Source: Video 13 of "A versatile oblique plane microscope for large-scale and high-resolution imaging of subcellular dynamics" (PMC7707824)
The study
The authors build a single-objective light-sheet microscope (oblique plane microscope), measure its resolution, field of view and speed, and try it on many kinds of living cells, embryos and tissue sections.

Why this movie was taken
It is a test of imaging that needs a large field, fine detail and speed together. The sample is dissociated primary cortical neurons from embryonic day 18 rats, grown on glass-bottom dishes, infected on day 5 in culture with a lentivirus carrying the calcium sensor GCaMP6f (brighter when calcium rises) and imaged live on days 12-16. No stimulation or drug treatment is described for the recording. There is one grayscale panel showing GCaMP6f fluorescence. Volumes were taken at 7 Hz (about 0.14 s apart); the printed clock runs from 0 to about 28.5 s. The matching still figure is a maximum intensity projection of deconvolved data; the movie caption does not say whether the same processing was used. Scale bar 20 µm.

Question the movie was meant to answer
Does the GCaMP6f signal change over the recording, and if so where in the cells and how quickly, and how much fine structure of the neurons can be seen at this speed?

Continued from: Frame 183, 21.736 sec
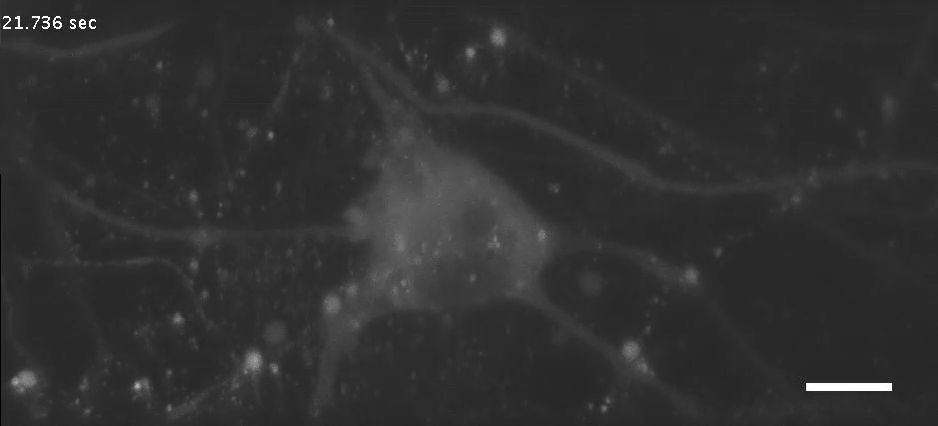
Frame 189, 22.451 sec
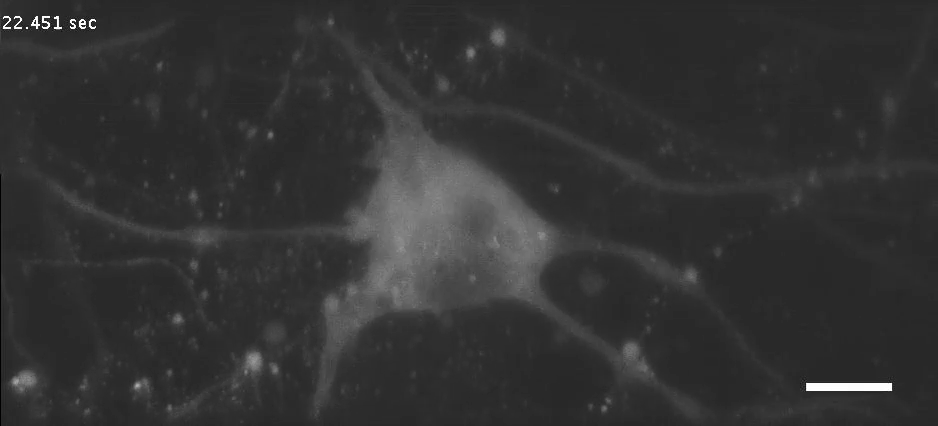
The neuron has ended its longest pause with an eleventh calcium rise, again probably a spike or short burst, about 3.1 s after the tenth. GCaMP6f jumps within one volume: by 21.879 s the soma, left dendrite and lower dendrites are bright, while the upper dendrite has risen less and its side branches are barely visible. They join by 22.022 s.

The soma and left dendrite also keep brightening between these two volumes, whereas the lower dendrites are already close to their peak. Scan timing explains the order; the sensor's own rise time, or further spikes in a short burst, probably contributes to the continued rise.

Clearance is visible by 22.165 s, and by 22.451 s the side branches are nearly lost and the dendrites much dimmer, while the soma still holds clearly more signal than before firing. The response is as large as the biggest earlier ones, so the pause reflects a temporary lack of drive or lowered excitability rather than failing responsiveness. The faint neurite at the far upper right brightens at 22.308 s, about 0.4 s after this onset began. That lag is too loose to show a link, given how often that neurite is active.

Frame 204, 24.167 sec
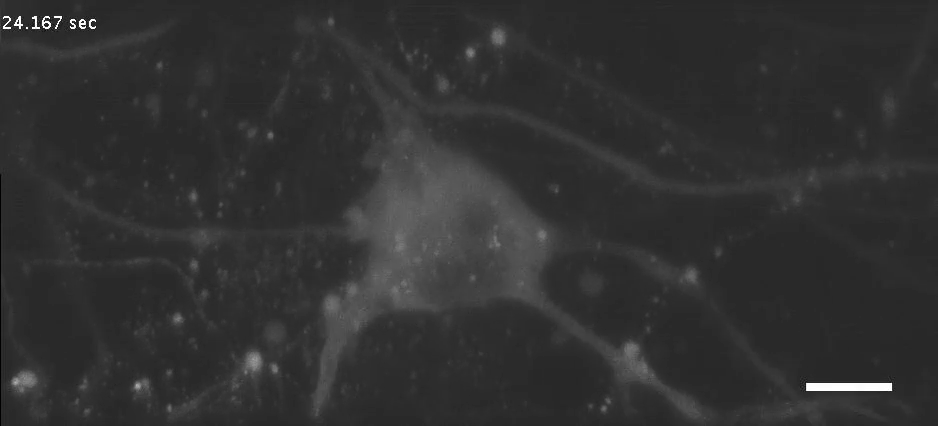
The neuron has cleared most of its eleventh calcium load and is now caught at the start of a twelfth rise, again probably a spike or short burst. GCaMP6f falls quickly in the soma and dendrites until about 23.0 s, then creeps down until 23.881 s with no visible local rise.

By 24.167 s calcium has climbed in both lower dendrites, the fine neurites near the right-hand tip and, slightly, the lower edge of the soma. The left and upper dendrites remain near their pre-event level. The right-hand branch is informative: its far, low-lying stretch has brightened while its part nearer the soma has hardly changed. Because separate processes brighten below a similar level, a scan meeting the event midway still explains this better than several dendritic tips starting together. The next volume should show whether the rest of the cell joins.

This onset follows the eleventh by about 2.0-2.4 s, so firing has returned to its commoner spacing after the long pause.

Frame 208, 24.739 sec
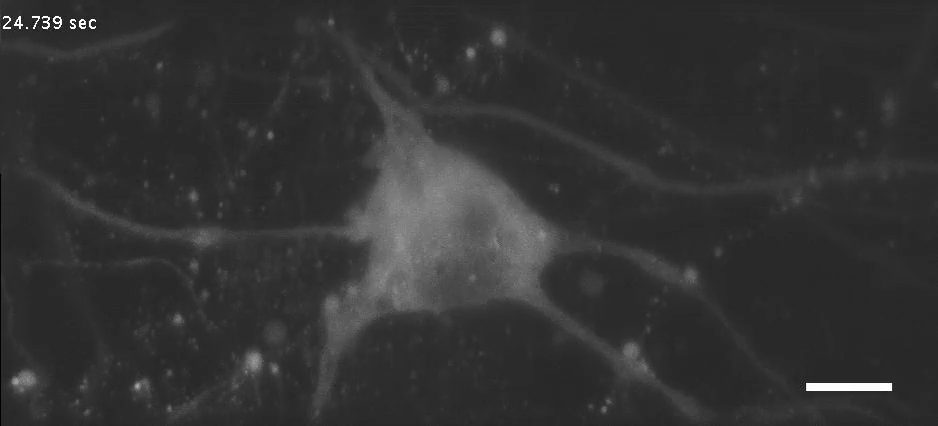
The neuron has completed its twelfth calcium rise throughout the cell and is already clearing it. By 24.310 s the soma, left dendrite and upper dendrite with its fine side branches have all joined the lower dendrites at high GCaMP6f, so the partial rise at 24.167 s was an onset, not an event confined to the lower tips. The lower dendrites themselves also brighten further between these two volumes. A scan that met the event midway explains the missing upper part, but this added rise probably reflects the sensor's own rise time or further spikes in a burst, as suggested for the eleventh event.

Thin processes again recover first: the side branches fade from 24.453 s and are almost lost by 24.596 s. By 24.739 s the far lower dendrites are dimmer than at onset, while the soma remains well above its pre-event level, consistent with slower clearance from its larger volume.

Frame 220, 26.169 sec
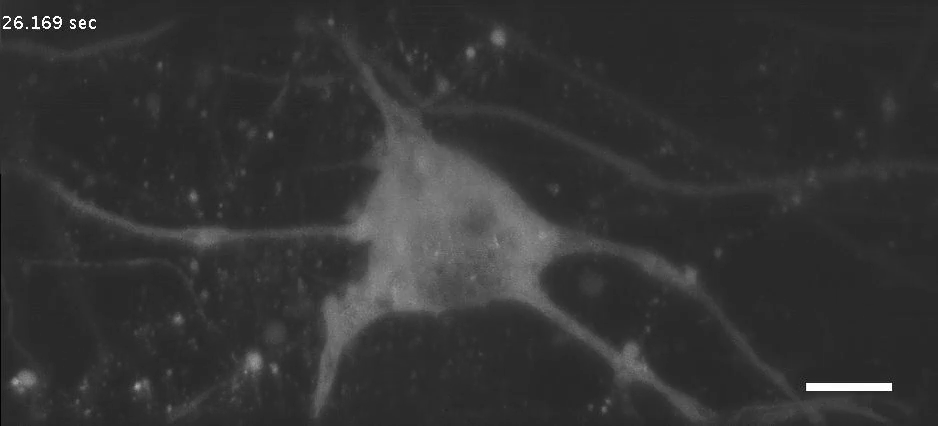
The neuron has cleared much of its twelfth calcium load and fired a thirteenth time, again probably a spike or short burst invading the whole tree. GCaMP6f first falls in the dendrites, with the far right-hand branch almost lost by 25.168 s, then drifts down in soma and dendrites until 26.026 s with no local rise beforehand. By 26.169 s the soma and all main dendrites are bright, along with the upper side branches, a fine process leaving the soma above the left dendrite, and the thin neurites near the right-hand tip.

This rise is about half the size of the twelfth in both soma and dendrites, like the weak third event, so the burst probably held fewer spikes. Despite being weak it still reaches every branch, which again fits spikes invading the whole tree.

The dendrites remain dimmer than the soma but change more in proportion: they roughly triple above background, while the soma gains about half. That fits a high membrane-to-volume ratio, which lets channels load thin processes strongly and pumps empty them quickly; signal from above and below in the thick soma may also dilute its change.

This onset follows the twelfth by 2.0 s, within the usual loose range. The long upper neurite again takes no visible part.

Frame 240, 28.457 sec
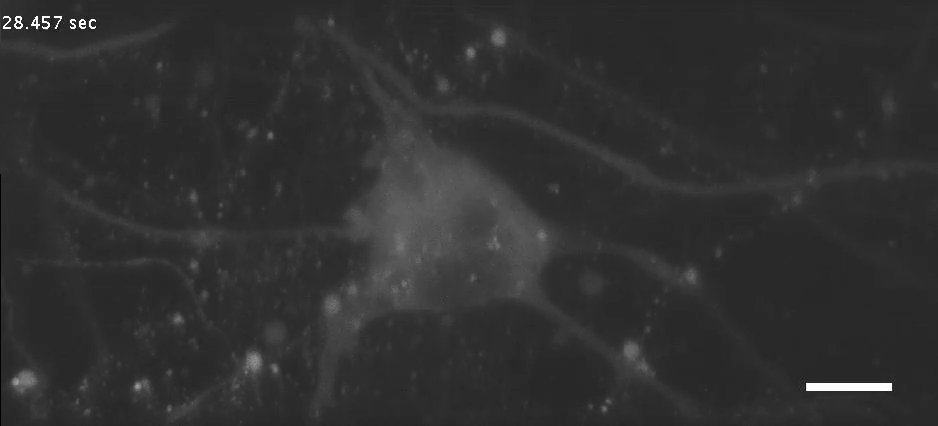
The neuron is clearing its thirteenth calcium load and does not visibly fire again before the recording ends, about 2.3 s after that peak. GCaMP6f drops quickly at first: the fine side branches are well down by 26.455 s, and by 26.884 s the dendrites are faint while the soma still holds more signal. From about 27.3 s, only the soma still creeps down. This fits fast clearance in thin processes and a slower somatic tail, shaped partly by the sensor's own unbinding.

Over about 28 s, the cell has produced thirteen whole-cell transients at intervals of 1.3 to 3.1 s. None was clearly local, so spikes invading the whole tree remain the best explanation, but whether network input or intrinsic excitability sets their timing is unresolved. The faint far upper-right neurite brightens at 26.884 and 27.885 s with no answering event here, again showing a separate schedule.

As calcium falls, the puncta within the soma regain contrast in the same places. Puncta outside the cell have dimmed steadily from the first seconds regardless of firing, as bleaching fluorophores would, and the long upper neurite has stayed nearly constant. The broad low zone in the soma stays dim, through a nucleus or thin cytoplasm that this view cannot tell apart.

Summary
The neuron fired repeatedly without described stimulation, and each event, probably a spike or short burst, raised calcium through the whole cell. Spikes invading the dendrites would open voltage-gated channels almost simultaneously, fitting the spread through soma and dendrites within one or two volumes. I count thirteen GCaMP6f transients, with onsets at 1.14, 3.58, 6.01, 7.29, 9.58, 11.87, 13.59, 15.02, 17.30, 18.73, 21.88, 24.17 and 26.17 s. Intervals ranged from 1.3 to 3.1 s, median 2.3 s, with the longest pause before 21.9 s, so firing was irregular around a loose rhythm. Sizes varied too: the third and thirteenth rises were about half the largest, probably bursts with fewer spikes. Fine branches lost half their rise in about 0.15 s, main dendrites in about 0.2 s and the soma in about 0.46 s, with a tail of one to two seconds. Pumps and exchangers probably clear thin processes faster because they have more membrane per volume. The dendritic decay is close to what GCaMP6f itself allows: about 0.4 s to fade after five spikes in hippocampal dendrites [PMC5138832]. The soma returned to the same low level at 1.0, 21.7 and 28.5 s, giving no sign of progressive calcium accumulation. The long upper neurite did not join in, but a faint far upper-right neurite showed calcium transients of its own.

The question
GCaMP6f clearly changes, in the soma, all main dendrites and fine side branches. It rises within one or two volumes, for example between 3.432 and 3.718 s, and mostly decays in under a second with a slower somatic tail (4.290, 26.884 s). Thin side branches, neurites near the dendritic tips, and sensor-poor spots in the soma are visible at peak (12.012 s). The movie therefore answers where, how quickly and how much structure clearly at this scale. It only partly resolves onset: lower parts lead in every event, but separate dendrites at the same level rise together and the front stops at a different level each time, which points strongly to the volume scan and not to a site of initiation. Single spikes and individual spines are not distinguished. Surroundings do not dim when the cell brightens, so event sizes can be compared, though not converted into spike counts.

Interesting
1. Larger events tended to be followed by longer gaps (rank correlation about 0.7 over twelve gaps), whereas the gap before an event did not predict its size. That fits a fatigue process left by each burst, such as slow potassium current or synaptic depression; models of bursting cortical cultures need such fatigue [PMC3795681]. The timing is secure, the correlation modest and the cause speculative. Patch recording with and without glutamate-receptor blockers would separate network from intrinsic drive.

2. The faint far upper-right neurite produced about twenty small transients, more than the main cell. Several came while the main cell was quiet, as at 14.872 s and at 20.163 s within its longest pause. It is probably another neuron's process. Some of its largest transients fell within 0.3 s of the main cell's onsets (12.012, 13.585, 19.019 s), but it is active so often that shared drive is not established. Longer, wider recordings could measure the correlation.

3. Many puncta stay in place and do not follow the transients, and they fade steadily, by about a third between 1 and 28.5 s. They could be bleaching lysosomal autofluorescence or sensor aggregates. I am fairly sure they do not report these transients, unsure of their identity; a lysosomal dye and uninfected controls would test it.

